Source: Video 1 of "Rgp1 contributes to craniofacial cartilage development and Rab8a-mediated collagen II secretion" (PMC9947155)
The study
The authors make CRISPR zebrafish mutants in rgp1, which encodes part of the complex that activates the small GTPase Rab6a, and examine cartilage development and protein trafficking in chondrocytes (cartilage cells).

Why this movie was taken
It is one of a pair, wild type and rgp1 mutant, for comparing Rab6a-labelled compartments in living cells. This one is probably the wild type, judged from file order and the text; the file itself carries no label. It shows stacked chondrocytes of the hyosymplectic cartilage in an anaesthetised, agarose-embedded larva at 3 days post-fertilization. Magenta: mCherry fused to wild-type zebrafish Rab6a, overexpressed mosaically from a Col2a1a promoter. Green: caax-eGFP, marking chondrocyte membranes; brightness differs between cells. Single panel, confocal with Airyscan processing, 40x water objective. 300 frames; the methods give a 300 ms frame interval and also a 300 ms delay between acquisitions, so the total time is uncertain. Playback is sped up. No clock or scale bar is visible.

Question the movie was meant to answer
Where are the Rab6a-labelled compartments in these chondrocytes, and how, if at all, do they move over time?

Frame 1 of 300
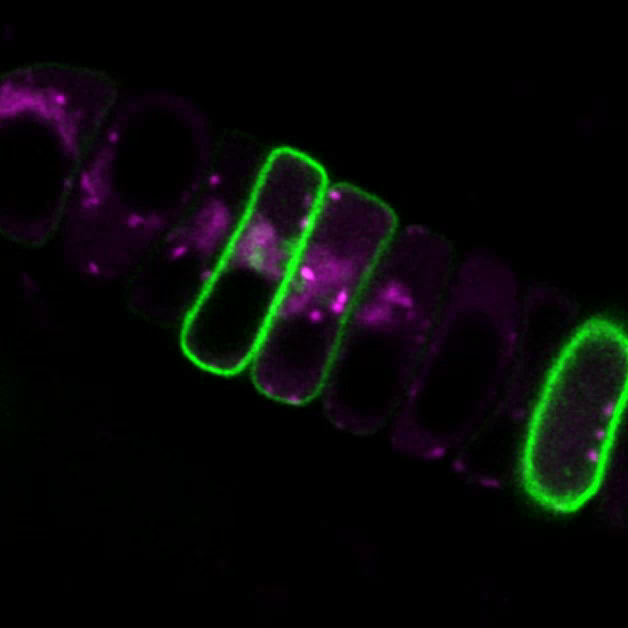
These chondrocytes form a single-file stack in the hyosymplectic cartilage, each a professional secretory cell that exports collagen II and proteoglycans into the matrix around it. In other cells, active, GTP-bound Rab6a sits on Golgi and trans-Golgi membranes, where it recruits motors and tethers for carriers going back to the ER or out toward the surface (for example dynein and kinesin-1 through BicD2, PMC11077774). Rgp1, with its partner Ric1, helps load that GTP, so the comparison with the mutant asks whether Rab6a compartments keep their normal place and motion when this activation is lost.

In this probable wild type, Rab6a is concentrated in a hazy central cluster in several cells, beside a large dark region that is probably the nucleus. The cluster is most likely Golgi: in the mid-stack cell with the brightest caax-eGFP (only one other cell, cut by the field's edge, is as bright), some of that marker overlaps it, as expected if membrane proteins pass through or recycle there. Brighter Rab6a puncta lie within the clusters, out in the cytoplasm and along the cell margins; these could be post-Golgi carriers, endosomes or Golgi fragments. The faint diffuse signal is probably cytosolic Rab6a, perhaps increased by overexpression, and its level differs between cells as mosaic expression predicts. Whether any puncta travel cannot be judged from one frame.

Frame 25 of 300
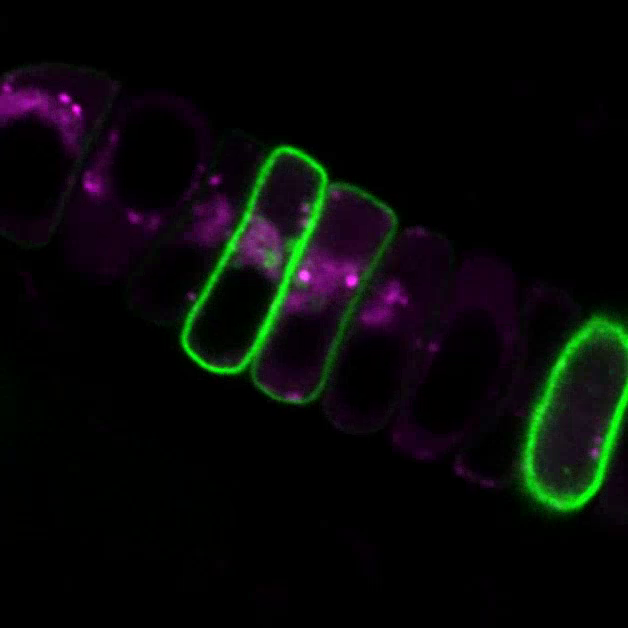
The chondrocytes hold their Golgi-like Rab6a clusters in place while the bright Rab6a puncta behave as separate, mobile compartments. The caax-eGFP outlines barely shift, so this motion is inside the cells. In the cell adjoining the brightest caax-eGFP cell, one punctum stays beside the shared border while three others file along the edge of the cluster and up the opposite border. The leading two, touching at first, dim one after the other as they go. The third follows nearly the same route, covers about two-thirds of the cell's width, and ends close to where they faded. Four bright puncta therefore become two by successive loss of the leaders, without a visible merger; they may leave the thin optical section or release Rab6a. A shared route and steady direction within seconds favour motor transport, probably along one microtubule bundle, over free diffusion, but neither motors nor tracks are labelled.

In the last cell in view, which the field cuts off (called the stack's end here), one punctum elongates and resolves into two, either by fission or because two touching carriers part. In the brightest cell, two puncta on the shared border draw toward each other. Peripheral puncta also vanish in other cells, probably by leaving the plane.

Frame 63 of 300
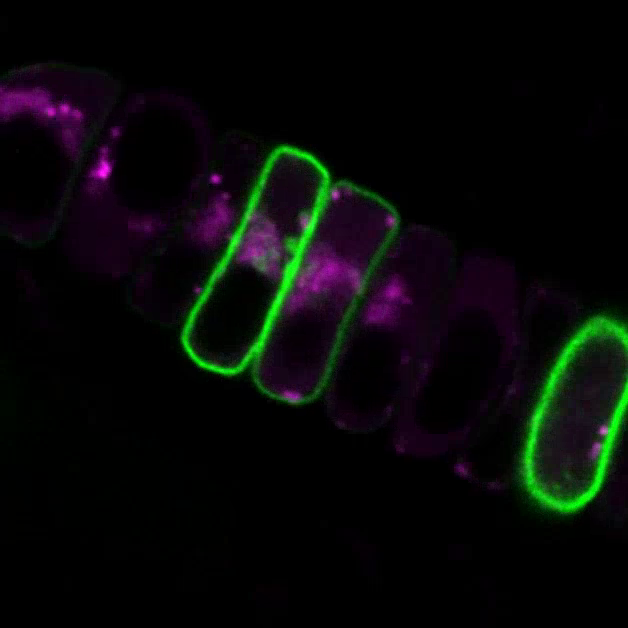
Rab6a compartments turn over and relocate around Golgi-like clusters that keep their place, so the cluster behaves as a lasting hub and the puncta as its changing population. In the brightest caax-eGFP cell, the two puncta that were approaching on the shared border touch and become a single, slightly brighter compartment that remains through the interval, as coalescence or tight clustering would produce; overlap in depth is less likely after so steady an approach, but is not excluded. In the adjoining cell, the punctum near the far border disappears first. The one by the shared border shifts a short way along it and fades, as does a smaller one that appears nearby. Meanwhile puncta brighten at two corners of this cell, but no continuous path links them to those lost, so delivery from the Golgi is only a guess. The losses could be exit from the plane, fusion into the cluster or Rab6a release. Bleaching alone is unlikely, because Rab6a brightens in another cell.

In that cell, second from the visible end of the stack, a bright group elongates and creeps along the probable nuclear edge. One punctum in the next cell hardly moves throughout, suggesting tethering or a pause between runs. Mobility therefore differs among compartments, as expected if motor engagement is intermittent.

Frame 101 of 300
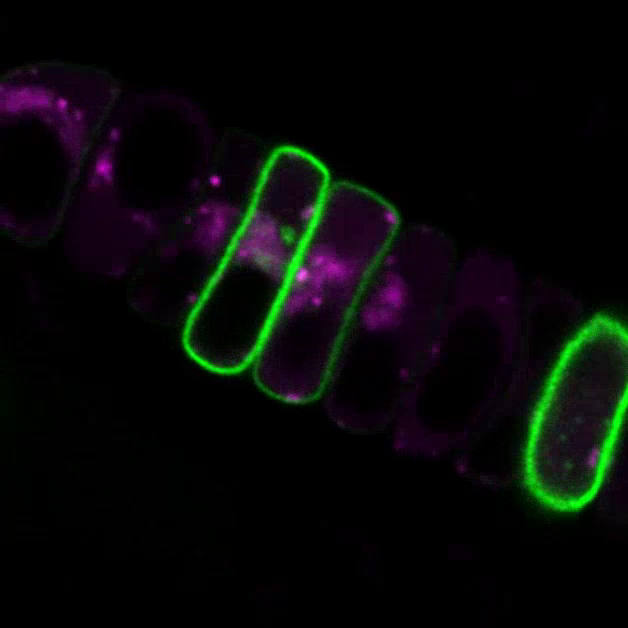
Membrane traffic in the brightest caax-eGFP cell shows a second, separate compartment, which makes a fast round trip along the cell border while the Golgi-like clusters hold their place. A lobed caax-eGFP body lying against the shared border runs along it toward the cell's free end, about half a cell width, until it lies beside the Rab6a compartment there. It then comes back and compacts between the cluster and the border, all within roughly 6–12 s. The directed run out and back is probably motor-driven. The body carries little Rab6a, unlike the overlapping cluster, so it is probably an endosome or similar organelle handling plasma-membrane-derived material; without an endosome marker, that identity is a guess. Lying beside Rab6a does not merge the two.

In the adjoining cell, successive puncta appear along the cluster, first near the shared border, then at its far side, and finally two again near the shared border. Shuttling could explain this, but so could different carriers entering the plane. Behind the brightest cell, a punctum brightens almost in place, dwells for about 20 frames, then stretches and slides along the cell margin past the probable nucleus as it dims, while a nearby punctum stays put. That suggests a carrier that docks and then leaves, and strengthens the case that neighbouring compartments differ in mobility.

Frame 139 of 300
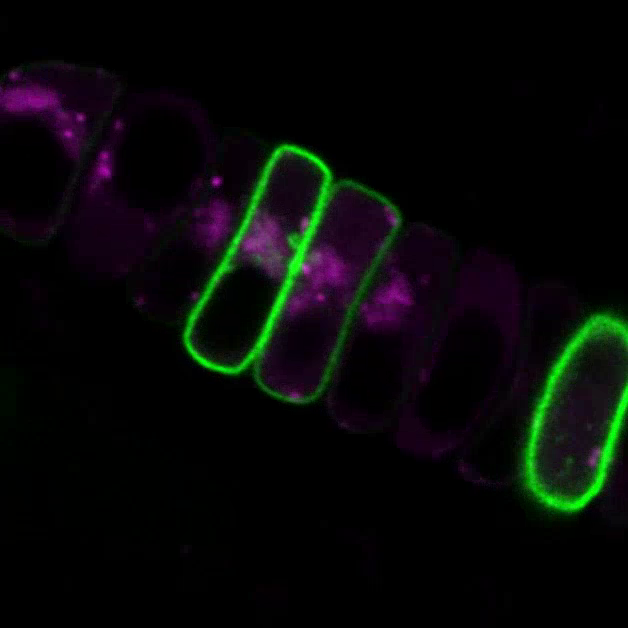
The caax-eGFP organelle in the brightest cell reverses course, returning early in the interval from beside the Golgi-like cluster to the border and staying there. This back-and-forth fits an endosome-like body exchanging membrane with the cell surface, but contact does not show fusion. A Rab6a compartment just along the same border edges toward it yet remains distinct, supporting two separate compartments. Late on, a small caax-eGFP bump appears on the opposite membrane beside the probable nucleus, perhaps a membrane fold or a vesicle docking or budding.

In the adjoining cell, a Rab6a punctum at the shared border dims, brightens for a while, then gives way to weaker spots, consistent with a carrier pausing there or focal drift. Second from the stack's end, Rab6a concentrates into one focus, fades, then reappears as an elongated group of puncta, perhaps remodelling. The long-stationary punctum beside the brightest cell still barely moves, strengthening the case for tethering.

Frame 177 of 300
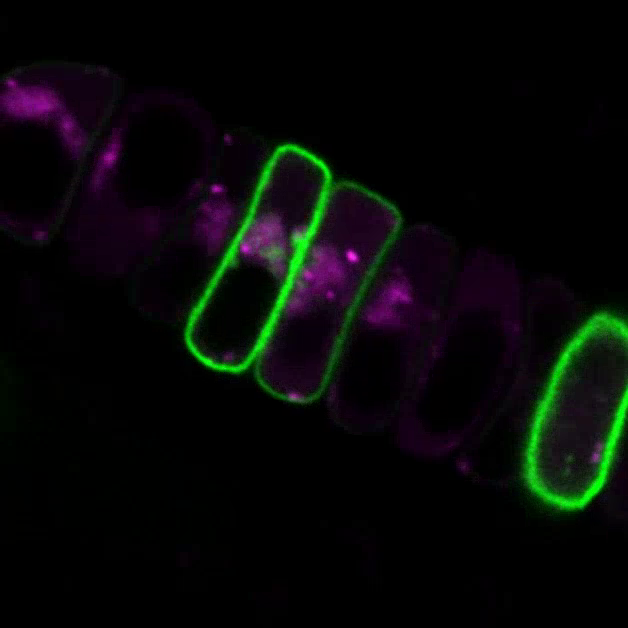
Rab6a compartments now spend most of their time dwelling, but they change place in abrupt steps. In the cell adjoining the brightest caax-eGFP cell, a dim spot near the far border shifts toward the cluster and brightens almost threefold within a few frames, about midway through the interval, then stays almost in place as an intense punctum beyond the cluster's edge. This fits a carrier rising into the plane and pausing; local Rab6a recruitment is also possible. In the brightest cell, another punctum appears early against the cluster near the opposite border and persists, probably a Golgi subdomain or a docked carrier.

The caax-eGFP organelle remains at the shared border. Near the end, the neighbouring Rab6a compartment slides along the border onto it, and the two signals overlap. This could be contact, cargo exchange or fusion, or simply overlap in depth.

The long-stationary punctum on the other side jumps about a fifth of a cell width toward its cluster in some three frames (about 1–2 s), rests against it, then drifts partly back. A fast step between two resting places suggests a brief motor run between anchoring sites, more than passive jitter on one tether. Second from the stack's end, separate puncta give way to a smooth streak along the probable nuclear edge, through merging, remodelling or focal change.

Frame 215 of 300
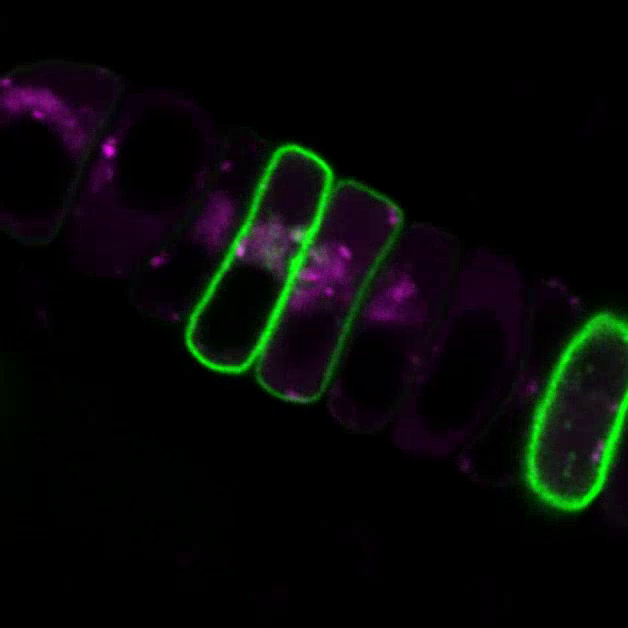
Rab6a compartments keep pausing, splitting and stepping, so their anchoring is temporary. In the cell behind the brightest caax-eGFP cell, the long-stationary punctum becomes irregular, dims and divides early: a small part stays at the cluster's edge while the other steps back away from it, slightly past its old resting place, and dwells there. Fission is probable, though two touching carriers parting would look alike. Soon afterwards a brighter punctum appears on the other side of the cluster, beside the probable nucleus, where one dwelt in frames 70–89. It stays for about 20 frames before starting to slide off and dim. Re-use of one place suggests a preferred docking site.

In the brightest cell, the punctum near the cluster moves to the border and fades, and one is again at that border through the later part, more like repeated docking or focal drift than a stable Golgi subdomain. At the opposite, shared border, the caax-eGFP organelle and Rab6a stay together for almost the whole interval, 11–23 s, apart from a brief partial separation. Such persistence makes chance overlap less likely and favours contact or a shared organelle.

In the adjoining cell, the intense punctum steps back toward its cluster early, dims and stays. Second from the stack's end, the smooth streak condenses into a lasting focus, suggesting remodelling of Rab6a membranes.

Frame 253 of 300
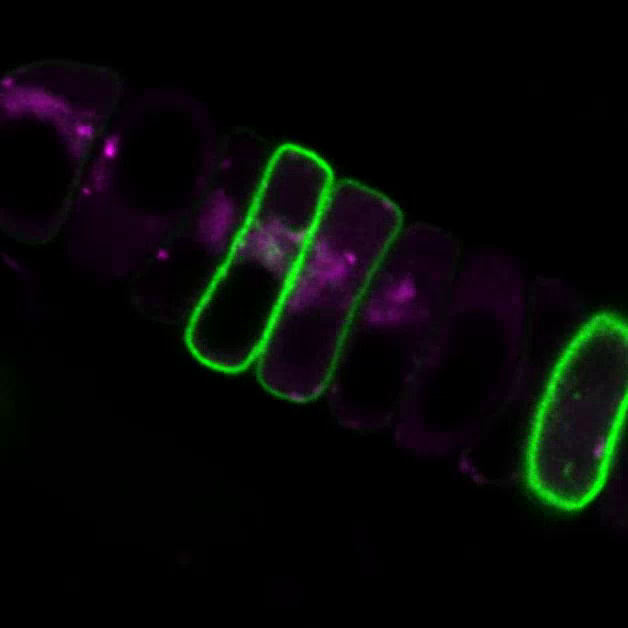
The brightest caax-eGFP cell shows that the Rab6a compartment and the caax-eGFP organelle at the shared border can part and rejoin. Early in the interval, a caax-eGFP body leaves the spot they share, runs nearly half a cell width along the border toward the free end and returns within about 3–6 s, while Rab6a stays behind; the two then overlap again, with caax-eGFP weaker by the end. This favours repeated contact between two bodies over complete fusion, although exchange of material is possible. On the opposite border, a Rab6a punctum holds on for 6–13 s, brightens and is then gone, so docking there is prolonged but not permanent.

Behind this cell, the punctum slides along the margin past the probable nucleus, rests and dims. A faint spot then drifts back, is almost lost for a few frames, and a bright punctum reoccupies the original site. One carrier shuttling out and back is plausible; replacement is not excluded.

Second from the stack's end, the focus opens into a short row of puncta, then becomes a single focus again, as a flexible tubule or touching carriers would, while small puncta appear farther along that border. Across the border, the end cell gains a bright punctum beside its cluster that dwells there. The adjoining cell's intense punctum persists while the Golgi-like clusters keep their positions.

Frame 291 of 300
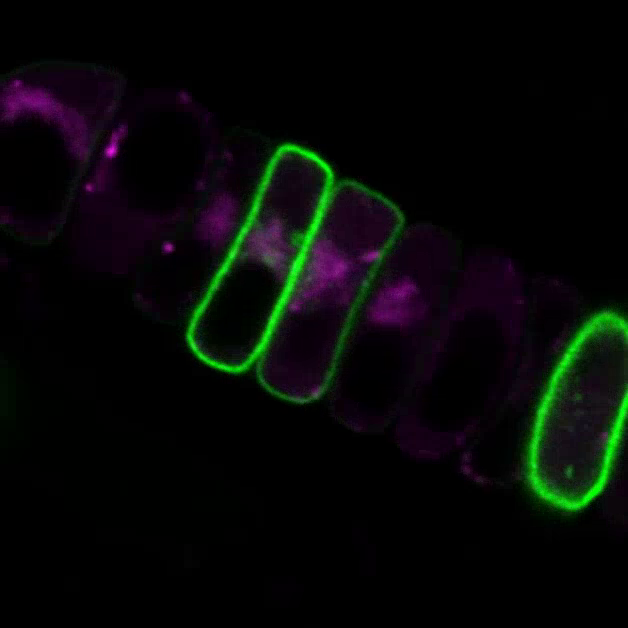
The chondrocytes keep their Golgi-like Rab6a clusters in place, while the surrounding Rab6a membranes still turn over within seconds. In the brightest caax-eGFP cell, Rab6a and caax-eGFP share the shared-border site through more than half of the interval. The Rab6a compartment then moves off along the border toward the free end over a few seconds and fades, as a compact caax-eGFP body with little Rab6a shows up at the old site. This weakens complete fusion and fits long-lasting contact followed by separation; whether material was exchanged, and whether the compact body is the same organelle, cannot be told.

In the adjoining cell, the long-dwelling punctum fades early, and a short Rab6a streak appears at the far border only at the end. It could be a carrier arriving at the surface, but no track links it to the cluster. Behind the brightest cell, a punctum fades, and after a gap of more than 20 frames another appears abruptly at almost the same place beside the probable nucleus. The fourth occupation of this spot (after frames 70–89, 193–216 and 243 onward) strengthens the case for a preferred docking site.

Second from the stack's end, the focus stays compact, then extends along the border, probably as a tubule or adjoining carriers, while the end cell's bright punctum is lost.

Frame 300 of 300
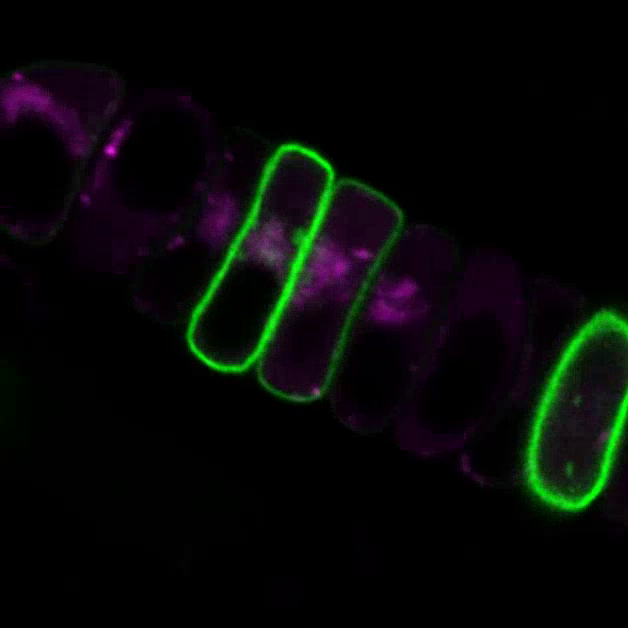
The chondrocytes show Rab6a membrane holding against the cell border for a few seconds and then coming away. In the adjoining cell, the streak stays pressed against the far border through most of this interval, then shifts back toward the cluster between one frame and the next and lies there at the end. Arrival at the surface is therefore plausible, but complete fusion is not: a compact Rab6a body is still there afterwards, assuming it is the same one. Retraction on a microtubule, or a tubule swinging from the Golgi, is probable.

Behind the brightest caax-eGFP cell, the round punctum can be followed as it leaves its docking site, edges toward its cluster, lengthens and dims. The caax-eGFP organelle stays at its border with little Rab6a. In the cell beyond the adjoining one, the cluster shows separate lobes, perhaps Golgi stacks shifting or coming into focus.

Overall, Rab6a occupies a stable, Golgi-like hub plus compartments that pause, run, re-use docking places and reshape. Whether Rgp1 is needed for this can only be judged against the mutant.

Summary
These chondrocytes keep a lasting, Golgi-like Rab6a hub beside the probable nucleus, surrounded by smaller Rab6a compartments that move, pause and turn over. In other cells, GTP-bound Rab6a recruits dynein and kinesin-1 to its carriers through BicD2 (PMC11077774). Motor transport is therefore likely here, but unlabelled. At 300 ms per frame the movie lasts about 90 s; a 600 ms cycle would give about 180 s.

In the first 7–15 s (frames 1–25), puncta in the cell adjoining the brightest caax-eGFP cell follow one another along their cluster and the far border; one covers about two-thirds of the cell's width. By 19–38 s (frame 63), many early puncta are lost and others appear. From about frame 154 an intense punctum dwells in the adjoining cell, fading by about frame 265, 33–66 s later. In the second cell from the visible end of the stack, Rab6a remodels between streak, focus and row. At the end, a streak holds against a border for a few seconds and comes away. Exit from the optical section could explain many losses. The clusters dim by about 5–35%, depending on the cell, so bleaching or focal drift contributes too.

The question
Rab6a lies mainly in juxtanuclear, Golgi-like clusters, and also in puncta or short tubules near the clusters, in the cytoplasm and along cell margins, with a faint diffuse pool. The clusters keep their positions throughout, changing mainly in internal texture and brightness. The smaller compartments alternate between short runs or abrupt steps, dwelling and reshaping; the clearest movement is in frames 1–25 and in a jump at frames 142–145, dwelling in frames 154–259, and border contact in frames 290–298.

The movie answers partly. Location and mobility are clear, but organelle identity, destination and fusion are not, because there is one optical section and no Golgi, endosome or microtubule marker. It cannot show what Rgp1 contributes.

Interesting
1. In the brightest cell, a caax-eGFP organelle with little Rab6a twice runs along the border and back (frames 66–85 and 227–237). A Rab6a compartment slides onto it near frame 175; they then stay together for most of 100 frames (30–60 s), parting and rejoining once, until Rab6a moves away in frames 277–283. It could be a recycling endosome in prolonged contact with a Rab6a carrier. That they are two bodies is fairly sure, exchange and identity are guesses. Test with Rab5, Rab11 or Rab7 markers and fast volumetric imaging.

2. Rab6a seems to re-use particular places. In the cell behind the brightest one, a spot beside the probable nucleus is occupied four times (frames 70–89, 193–216, 243–255 and 281–295). In the adjoining cell, a spot sits at the free end, facing out of the stack, for most of the movie and weakens late. These could be docking or secretion sites: in HeLa cells, RAB6 and ELKS confine secretion to hotspots (PMC6605799), and ELKS1 captures Rab6 cargo in neurons (PMC7360120). Recurrence is fairly sure, secretion speculative. Test with a pH-sensitive secretory cargo or tagged collagen, plus ELKS.

3. Several neighbouring cells have clusters at mid-length with probable nuclei toward the same end, whereas the cell second from the visible end is reversed. Zebrafish jaw chondrocytes do share a microtubule-organizing-centre polarity, with reversals between zones, and fail to stack without Fat3 or Dchs2 (PMC4207671). This suggests locally coordinated polarity; confidence is low in one section. Test with nuclear, Golgi and centrosome markers across many stacks, then in fat3 or dchs2 mutants.

